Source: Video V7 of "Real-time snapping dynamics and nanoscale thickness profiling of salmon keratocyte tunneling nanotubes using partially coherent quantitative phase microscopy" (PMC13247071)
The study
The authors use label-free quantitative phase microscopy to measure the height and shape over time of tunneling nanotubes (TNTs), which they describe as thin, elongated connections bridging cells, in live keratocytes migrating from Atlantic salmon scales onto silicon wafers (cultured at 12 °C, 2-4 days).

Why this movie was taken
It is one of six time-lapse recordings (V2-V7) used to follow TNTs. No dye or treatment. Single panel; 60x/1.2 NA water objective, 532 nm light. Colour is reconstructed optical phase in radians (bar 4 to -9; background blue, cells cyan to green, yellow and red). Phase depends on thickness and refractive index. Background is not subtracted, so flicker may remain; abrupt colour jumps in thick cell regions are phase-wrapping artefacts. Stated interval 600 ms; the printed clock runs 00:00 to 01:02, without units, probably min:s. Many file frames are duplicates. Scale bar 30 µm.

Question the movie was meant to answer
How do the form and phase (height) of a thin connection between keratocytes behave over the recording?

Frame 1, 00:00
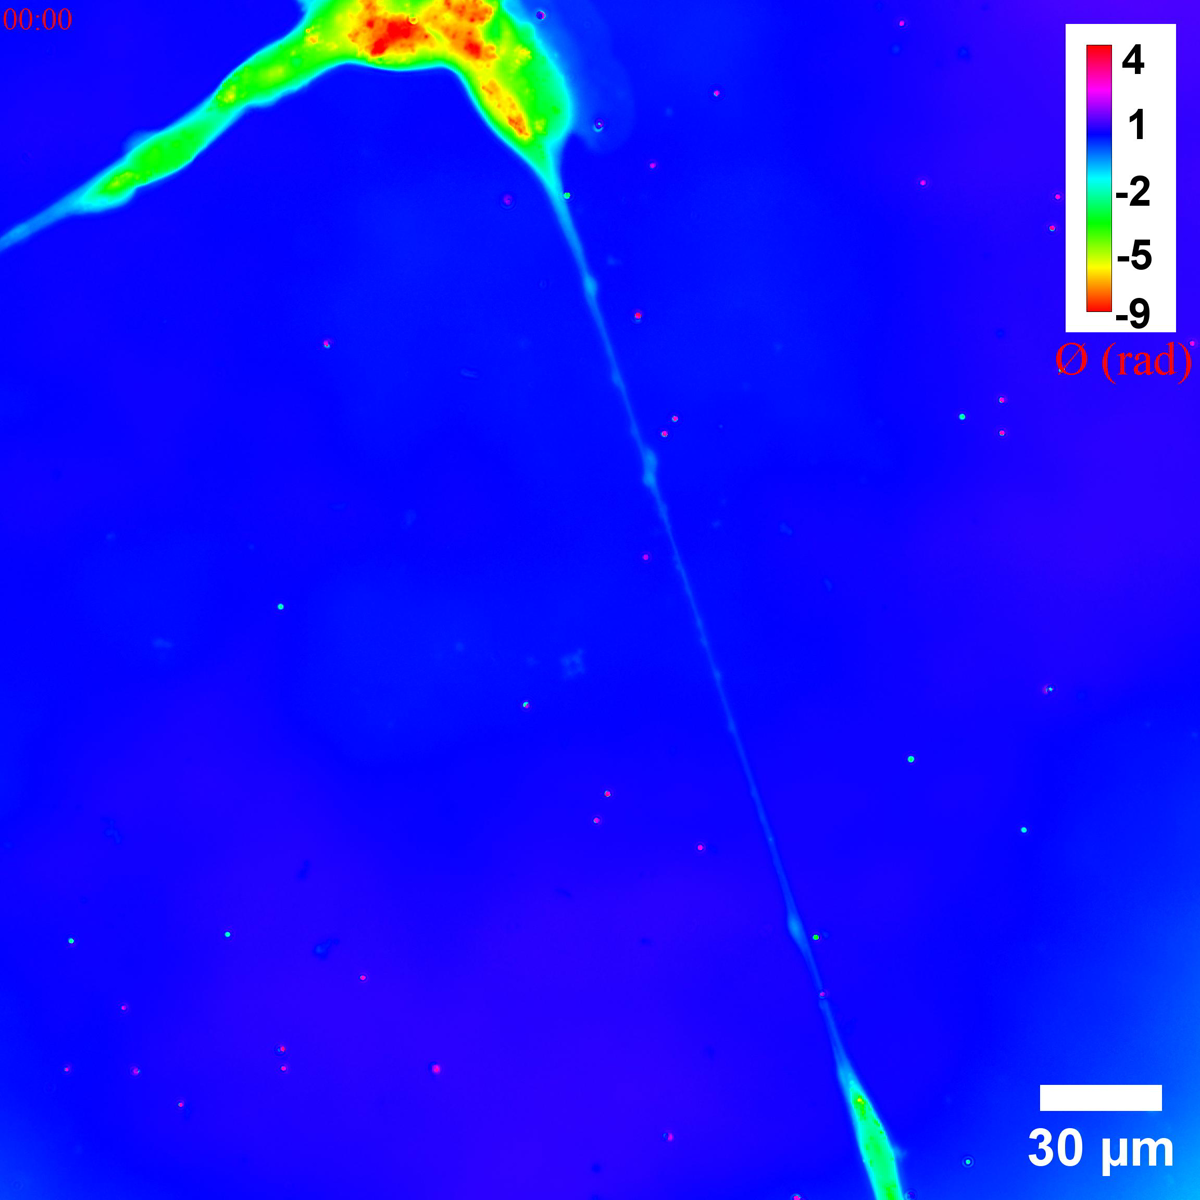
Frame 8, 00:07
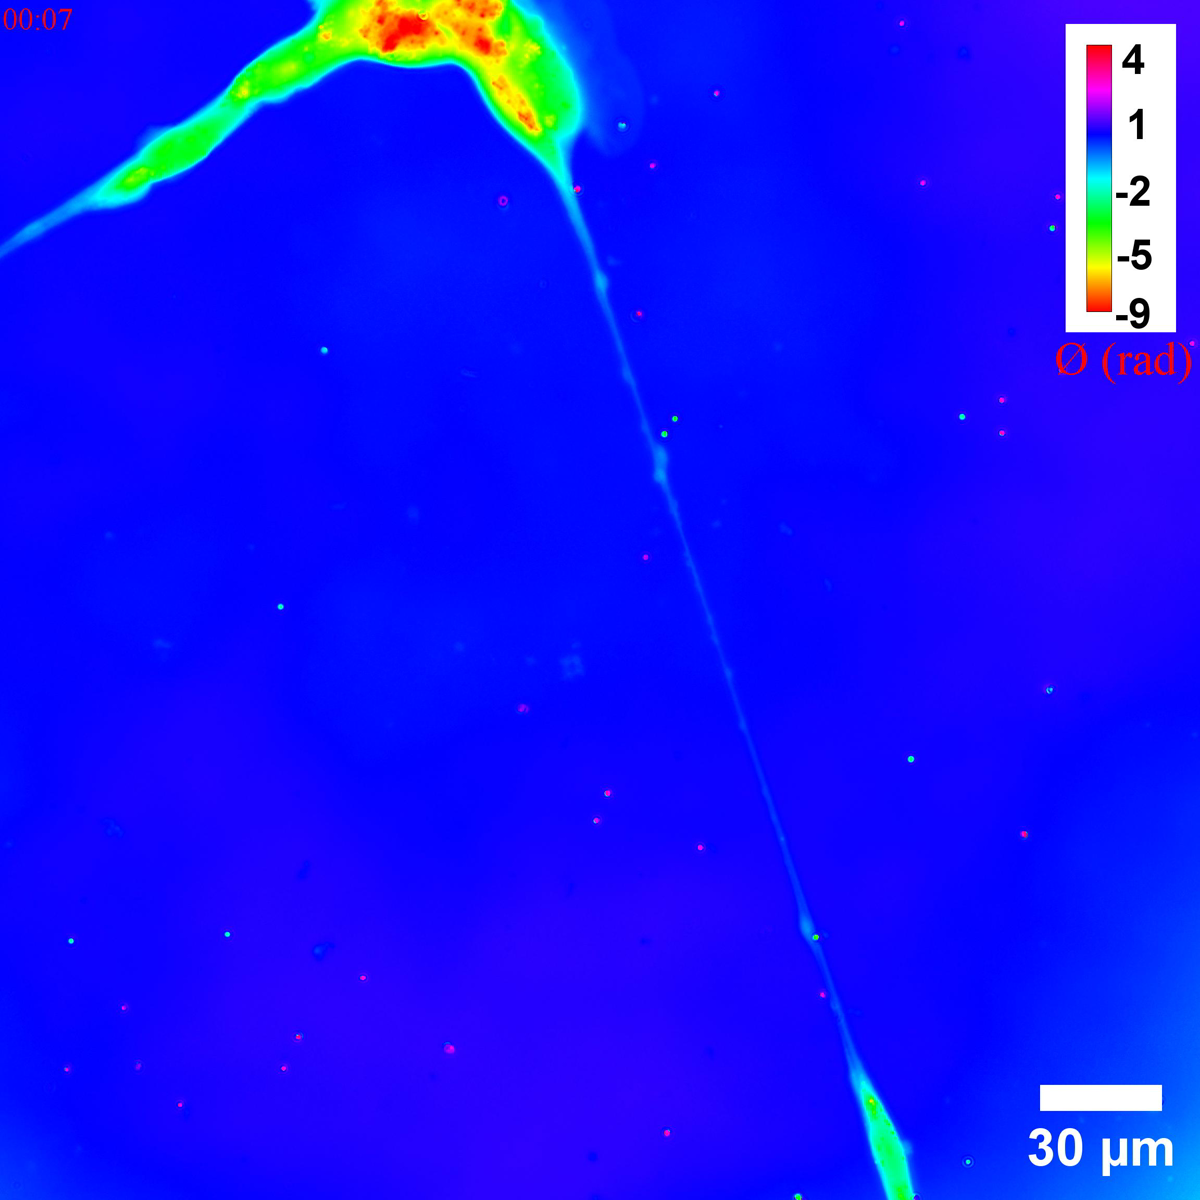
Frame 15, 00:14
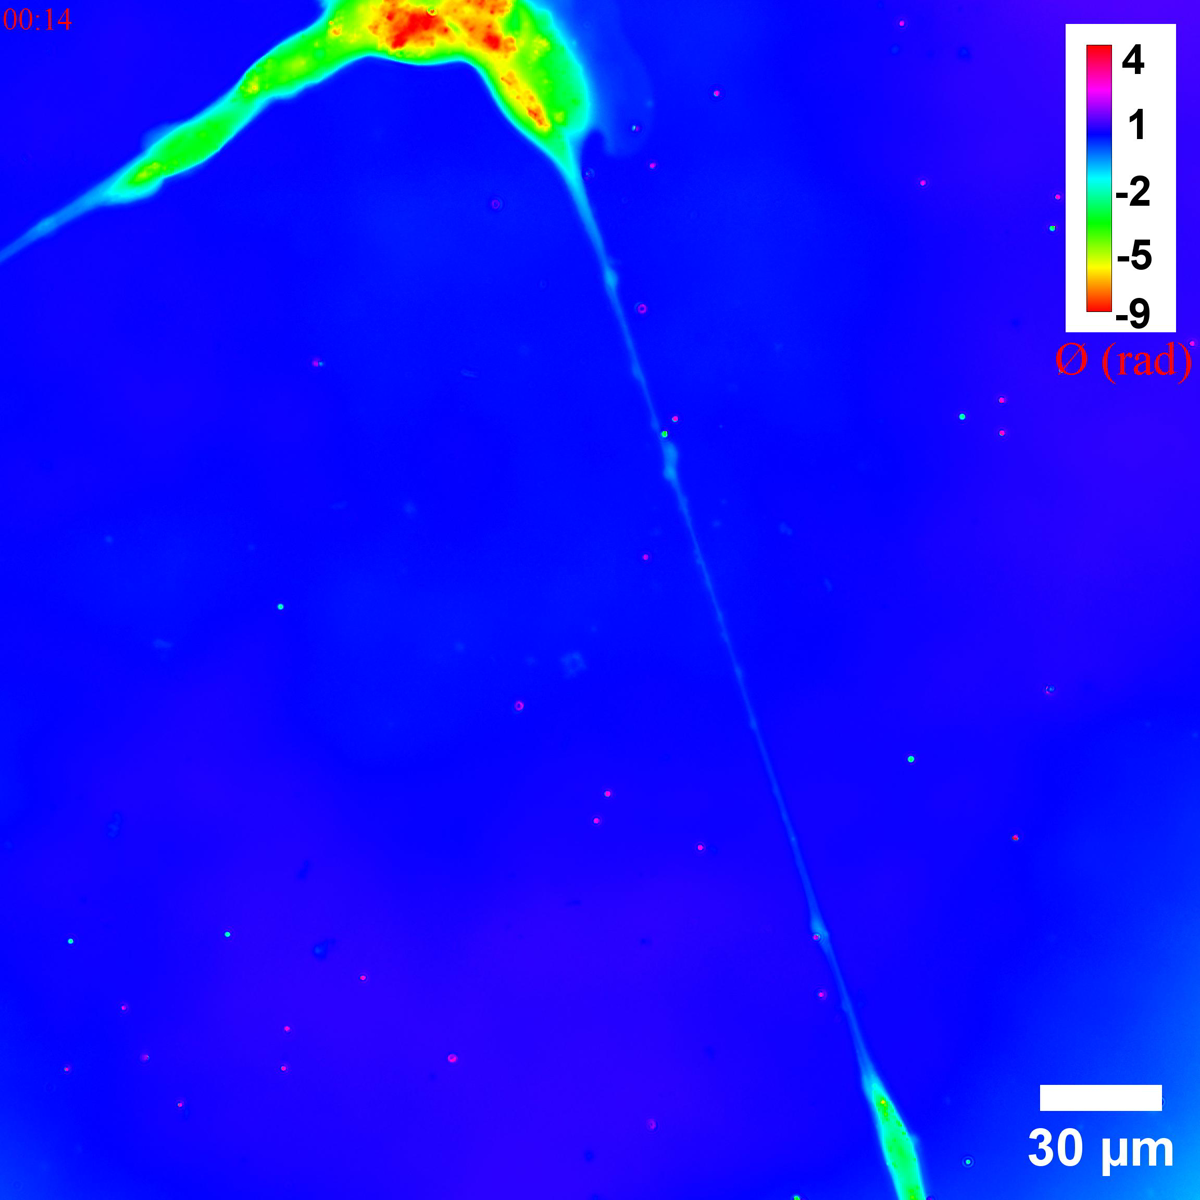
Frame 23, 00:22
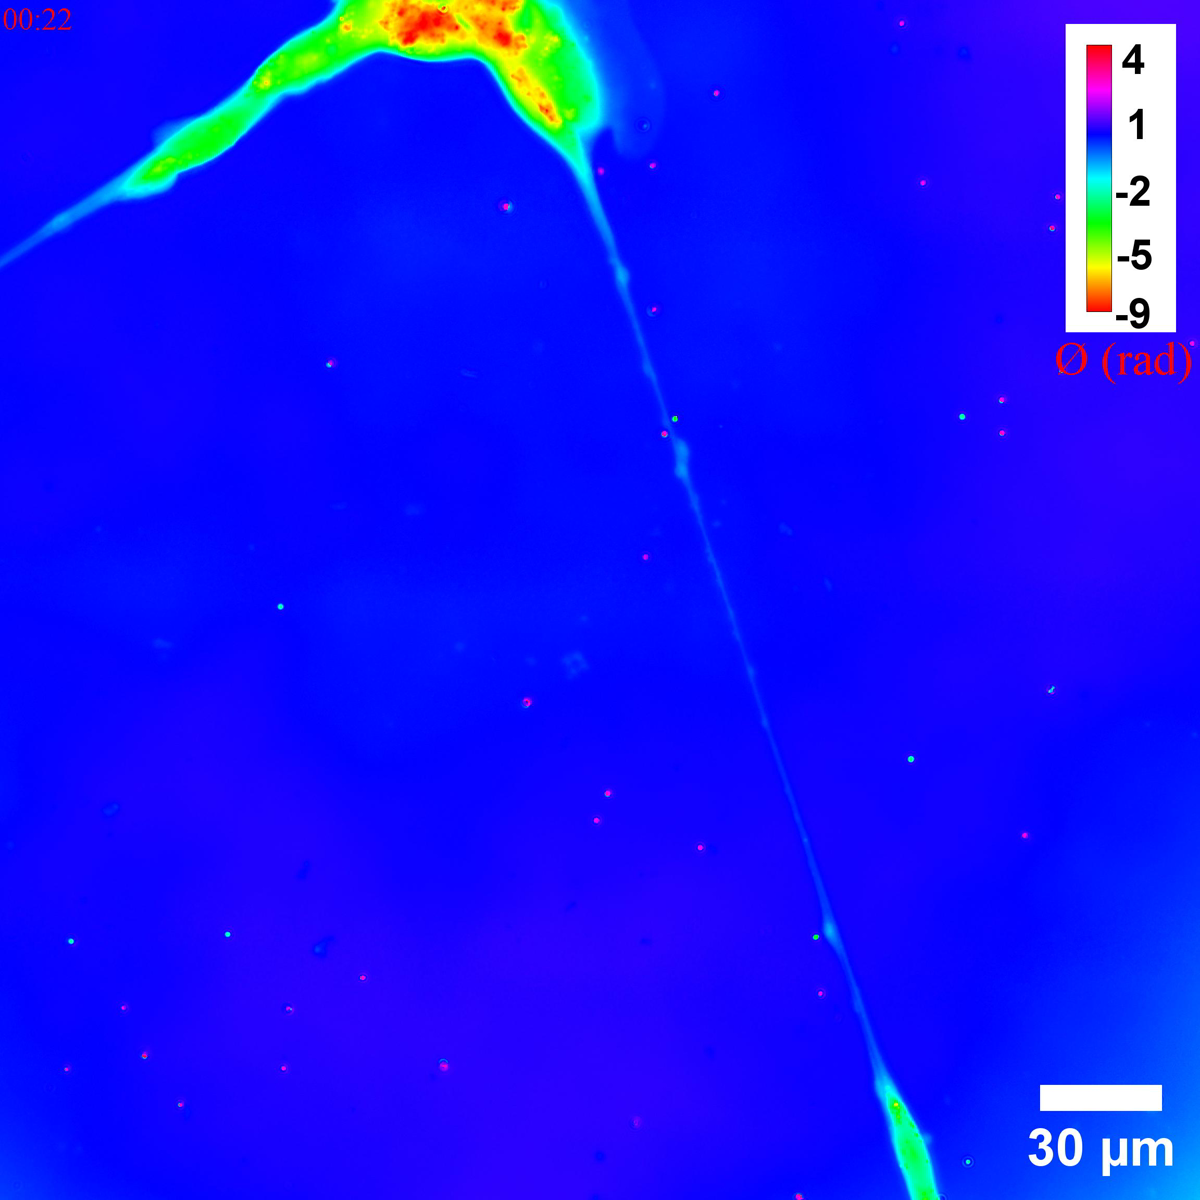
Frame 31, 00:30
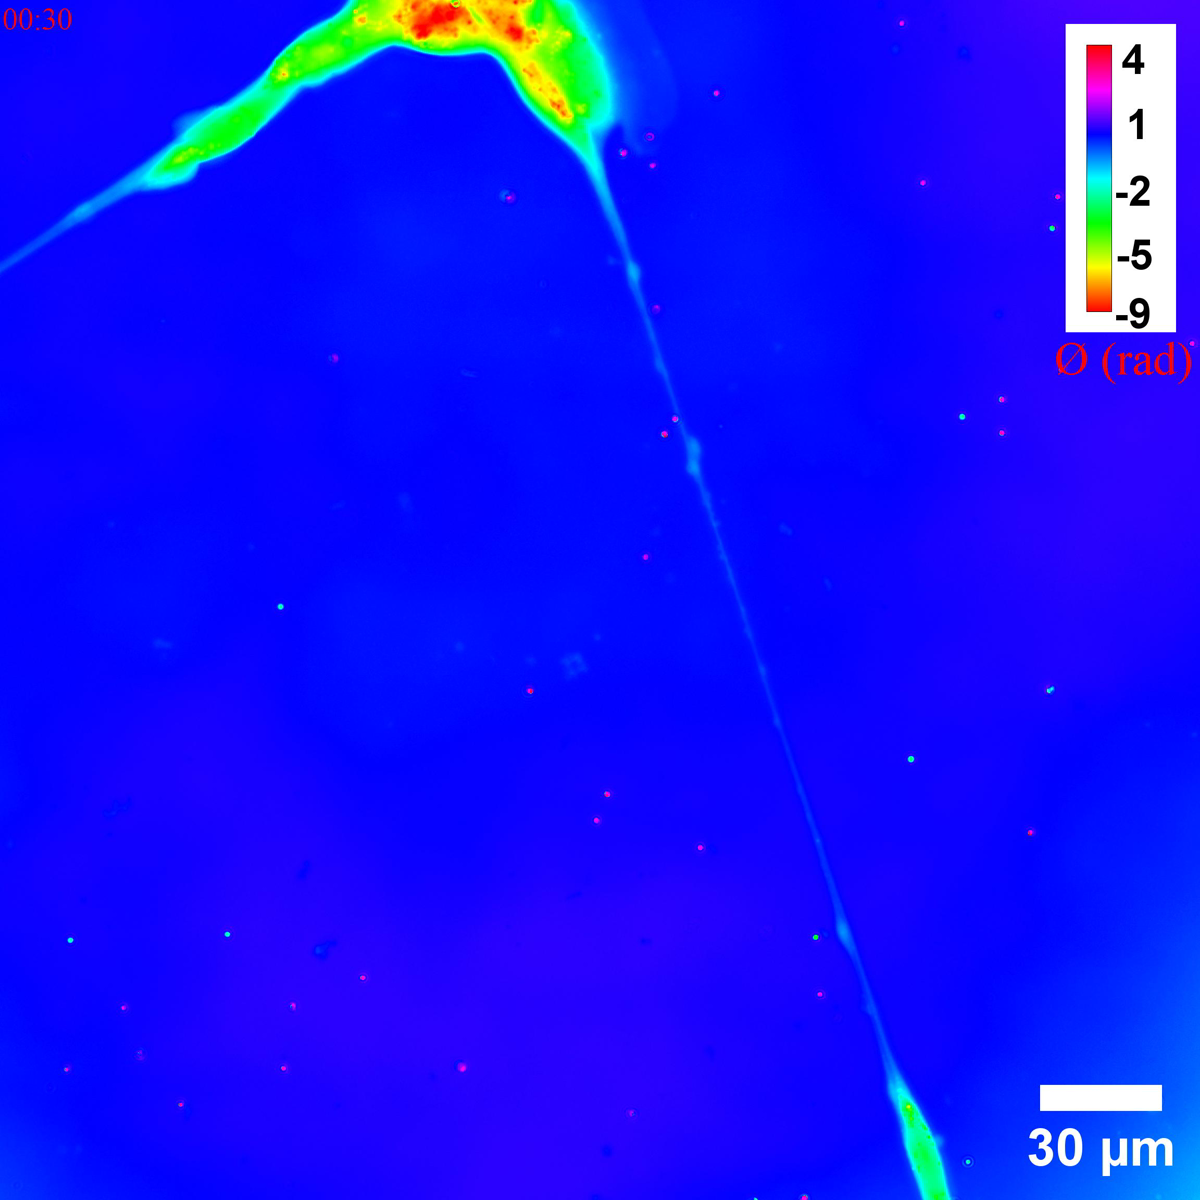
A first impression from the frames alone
The thinning may fit constant volume if the tether is narrower than the optics resolve, which weakens the inferred material loss. The notes report about 8% lengthening and 7% phase loss here by 01:02. They compare the loss with thinning of a resolved cylinder, whose height falls as the inverse square root of length (about 4%). If the tube is narrower than the optical or file resolution, peak phase follows cross-sectional area. The expected loss is then about 7%, close to the reading. On the same basis, the 28% lengthening and 30% loss reported at 03:19 should be compared with about 22%, not 12%. The 01:02 loss would then need no outflow and the later excess would be modest. How phase converts to height decides the answer to the paper's question about height.

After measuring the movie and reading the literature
Stretched cell tether thins without losing material
In one movie of two fish skin cells pulling apart, the thread between them lengthens by about a third and looks thinner, but the optical signal summed along it stays level or rises, so the thinning there needs no loss of contents.

Two keratocytes drift apart and the thread between them is pulled longer. Does its fading colour mean that material leaves, or only that the same material is spread over more length?

The limits come first. This is one tether in one movie. No point-spread measurement was possible, so the claim that the tube is narrower than the optics resolve is untested. The only other movie with a bounded segment, MOESM6, behaves differently: its segment shortened 12% and lost about 36% of its summed phase.

The lengthening is real: 7% at frame 63, 24% at frame 200, 32% at frame 246 between the two large beads. Peak phase just under the middle bead falls 13% by frame 63 and 34% by frame 200. The first reader's values are right in kind but depend on the place sampled.

The decisive measure is phase summed across the thread and along a segment, which blur and modest tilt preserve. By frame 200, none of four adjoining segments has lost signal, though each is 18-33% longer: two are near constant (1.00-1.10 and 0.99-1.04) and two have gained (1.16 and 1.10-1.22). An earlier 12% loss above the middle bead came from windows that grew with length and is withdrawn. In the named stretch the slope of the sum against length is +0.03 [-0.04, 0.10] over frames 1-200, and phase per unit length falls with slope -0.97. Artificial lines came back mostly within 3%, so the quarter lost under constant membrane area would have been seen.

Some results limit this. Frames 1-63 alone do not decide (-0.23 [-0.56, 0.03]). Over the whole movie the named stretch rises (+0.23). The lower half gains, by inflow or a sliding bead; these were not separated. So "no net loss" is well supported, strict conservation less so.

The reader's correction is right in direction: the material-loss inference is not needed, and no later excess remains in the sum. Peaks fall faster than the mean, probably because material becomes uneven (lower quartile -30%, mean -24%). The fitted width, 1.2-1.7 um, does not narrow. Integrated phase follows dry mass, so water exchange is not excluded.

The paper reports height and width at one fixed place, with no length or integral (Fig 6). Conserved volume under quick stretch is known for Drosophila axons (PMC5660205). What remains new is one phase-based instance in a keratocyte tether, mainly a caution for single-profile height.

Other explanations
1. Outflow of contents: needs a falling integral. 0 of 4 segments fall by frame 200. Test made. About 0.05 here. A loss within frames 1-63 of a few per cent is not excluded (0.97-0.99).
2. Resolved cylinder, height as 1/sqrt(L): predicts slope -0.5 for peak and narrowing. In the named stretch peak is -1.36, against it; but over the whole thin segment the density slope is -0.65 and in 0.45-0.81 it is -0.37, because those parts gain material. Rejected only for the named stretch.
3. Constant membrane area with fluid expelled: predicts about -24% in the integral at +31%. Not seen. About 0.05.
4. Constant radius fed from the cells: predicts integral rising with length. Not in the named stretch to frame 200; a partial version fits the lower half (slope +0.63 for 0.45-0.81). Inflow or a sliding bead; not separated. About 0.5 as a local addition.
5. Tilt or defocus: integrated phase is insensitive to modest amounts (established optics); the tilt change needed is implausible. About 0.03.
6. Display, compression or background artefact: injected lines recovered; two background widths agree. About 0.05.

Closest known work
Nearest, opened: PMC5660205. Three Drosophila axons stretched 13-26% in under a minute thin as (1+strain)^-1/2, read as conserved volume; diameter falls further when stretch is held. Same: fast lengthening with thinning that needs no loss. Different: imposed stretch, axons, diameter from confocal images; its phase imaging was not done under stretch. Left as new: an integrated-phase balance on one naturally pulled keratocyte tether.
PMC9551289 (opened at selected passages): HEK293 TNTs are elastic; stable ones elongate at about 0.35 um/min. No volume or thickness balance in the passages read.
PMC7018976 (not opened; search opening only): model of beaded membrane nanotubes.
PMC6334941 (not opened): theory of solid bodies moving along tubular tethers.

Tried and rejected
Windows scaled with length: noisy bead totals (bead B 0.77-1.04) and an apparent 12% loss above the middle bead. Fixed-pixel margins gave 1.00-1.10 instead, so that loss is withdrawn; up to 46% of this short segment was masked for dust in some frames.
Minor beads as strict markers: the bead near 0.56 seems to slide, so 0.45-0.55 and 0.55-0.81 disagree.
Gaussian area sampled in fixed small windows falls in several places (0.12-0.17 by 22%, 0.85-0.92 by 15% at frame 200); this is per length and expected from stretch.
Width test: 7% stretch narrows a cylinder only about 3%, below what can be seen.
MOESM3 tracking gave no output. MOESM6 has no fixed marker and its limits lie on bead shoulders, so 36% is approximate. MOESM5 has no measurable length.

